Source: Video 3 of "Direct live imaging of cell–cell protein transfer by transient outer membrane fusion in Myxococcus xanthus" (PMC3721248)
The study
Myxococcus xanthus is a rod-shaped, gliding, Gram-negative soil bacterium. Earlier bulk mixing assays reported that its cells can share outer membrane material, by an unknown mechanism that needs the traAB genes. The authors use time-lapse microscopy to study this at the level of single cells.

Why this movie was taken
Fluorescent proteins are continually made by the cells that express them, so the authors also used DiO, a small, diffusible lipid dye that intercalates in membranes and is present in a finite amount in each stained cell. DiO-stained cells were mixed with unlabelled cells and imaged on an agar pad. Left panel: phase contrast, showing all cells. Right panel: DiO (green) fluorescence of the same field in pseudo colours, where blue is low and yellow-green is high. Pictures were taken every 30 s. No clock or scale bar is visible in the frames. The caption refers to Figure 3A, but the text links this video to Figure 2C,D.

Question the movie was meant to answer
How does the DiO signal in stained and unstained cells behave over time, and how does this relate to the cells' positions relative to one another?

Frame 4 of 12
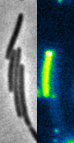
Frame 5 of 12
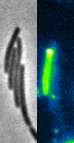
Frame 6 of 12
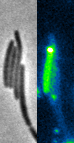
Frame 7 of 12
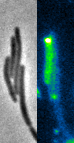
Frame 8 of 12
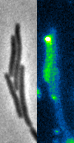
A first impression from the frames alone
A cell flanks the loaded donor along its whole length yet stays dark. The passing cell touches the donor in frame 4, flanks it fully by frame 6 and has left by frame 9 with its exposed body at background. The middle cell showed dye within one or two frames of a similarly broad contact. Inference: uptake may depend on partner compatibility (for example TraA type or level), on sliding speed, on face-specific junction sites, or on whether the donor's junction components were already engaged on its other flank. The last idea would mean junction capacity is limited.

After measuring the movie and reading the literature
A touching neighbour cell takes up no dye
One bacterium slid along the full length of a dye-loaded neighbour for one to two minutes and gained no measurable dye, while two other cells in the same group lit up; the original paper outlines this very cell and says that contact alone is not enough.

What could not be tested comes first: the movie shows no Tra protein, no mutant and no raw counts, so the cause of the failure is open. The event is a single cell, 1 dark of 3 followed.

Myxococcus cells can share outer-membrane material, including the dye DiO, when they lie side by side. The first reader noticed that one unlabelled cell slid along the free flank of a dye-loaded donor and stayed dark. That is real. After converting colours to levels and correcting a displacement between the panels, the passing cell is alongside 5, 25, 40 and 19 rows of the donor in frames 4 to 7 and is free by frame 8. When it then enters an area that had been empty, fluorescence there stays the same, 27.3 before and 26.7 after, error about one level. The method sees uptake elsewhere: the middle cell's exposed part reads 54-60 against a background of 16-20, and the outer cell rises from 29 to above 50.

Brevity alone is a weak explanation. Contact length weighted by donor brightness was about 12,800 for the passer and about 14,600 for the middle cell by the time its rise was measured. Against a pure chance account, the passer also lay beside the dyed outer cell in frames 8-12 without gaining signal, so a defect of that one cell remains possible. Video 2, with a protein marker instead of dye, shows one pair meeting twice: recipient signal goes from about 19.5 to 23.2 after the first meeting and to 42-50 after the second. The small first step may be slight transfer or glare, so this supports variable success within one pair, not complete failure. In Video 5 one companion cell stays dark by eye.

The best account is that contact gives only a chance of forming a Tra-dependent junction. Limited junction capacity of a busy donor is not excluded but has no support: no competing partner is visible at Video 2's first contact.

The source paper reports the finding directly. Figure 2C is this field with the same cell in red, and its legend says it touches the donor but does not become labelled. The text infers a need for specific TraA contacts, and Figure 2 supplement 1D and the Figure 4C legend add further cases. Only the dark cell's number is missing there.

Verdict: observation confirmed, interpretation partly supported, already in the source paper.

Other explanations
1. Contact too brief or too fast (about 0.2 as sole cause). FOR: end moves 13-16 px per frame, one full-overlap frame; outer cell, touched by the donor's end in frames 1-2, had not risen by f3. AGAINST: contact rows times donor level sum to about 12,800 for the passer; for the middle cell about 14,600 up to f4, when its rise is already measured (with about 8 rows assigned to the middle cell in f2 by eye). Comparable exposure, n=1 each. Sliding speed is not separated.
2. Cell-specific incapacity of the passer, such as low TraA or poor condition (about 0.15). FOR: dark beside both the donor and the dyed outer cell. AGAINST: Methods describe staining cells of one kind with no mutant named in this mix (inference); Video 2 suggests one fixed pair can do both. Not tested.
3. Donor's junction capacity used on its other flank (about 0.04). FOR: donor was draining into the middle cell. AGAINST: in Video 2 the first contact gave little with no other partner visible; the dyed outer cell also failed to load the passer.
4. Face-specific junction sites (about 0.03): untestable.
5. Artefact of display, bleaching or registration (about 0.05). AGAINST: registration corrected; outer cell stays 25-30 levels above the passer in the same frames.
These overlap and need not sum to one.

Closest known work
PMC3721248 (source, opened): nearest. Same cell, same claim, same reason. Left as new: only a number for the dark cell and an exposure comparison, n=1.
PMC12045341 (2025 preprint, passages read): close contact alone is insufficient in cells lacking TraAB or with incompatible TraA; proposes a repulsion barrier; seven tracked lateral transfers did not pass through TraA foci. Differs: no failed contact beside a successful one on the same donor in the passages read.
PMC3325183 (2012, passages read): TraAB needed in donor and recipient; specific contacts needed.
PMC6626042, PMC3820747 (not opened, abstract openings): TraA clustering and recognition between compatible genotypes.

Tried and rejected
Overlay without registration misplaced the outer cell's dye near the passer; corrected. Raised readings below row 120 in f9-12 were rejected as uptake because they were there before the passer came. Readings of 30-38 in f7, rows 60-80, are within donor glare and were not used. My first wording that Video 2's first contact gave no transfer was narrowed: the recipient is about 3.7 levels higher afterwards, either a small transfer or glare. 'Too short' as the leading mechanism was lowered after the exposure sum. A cell-specific defect was raised because the passer failed beside two dyed cells. A wording search of PMC12045341 gave no match.

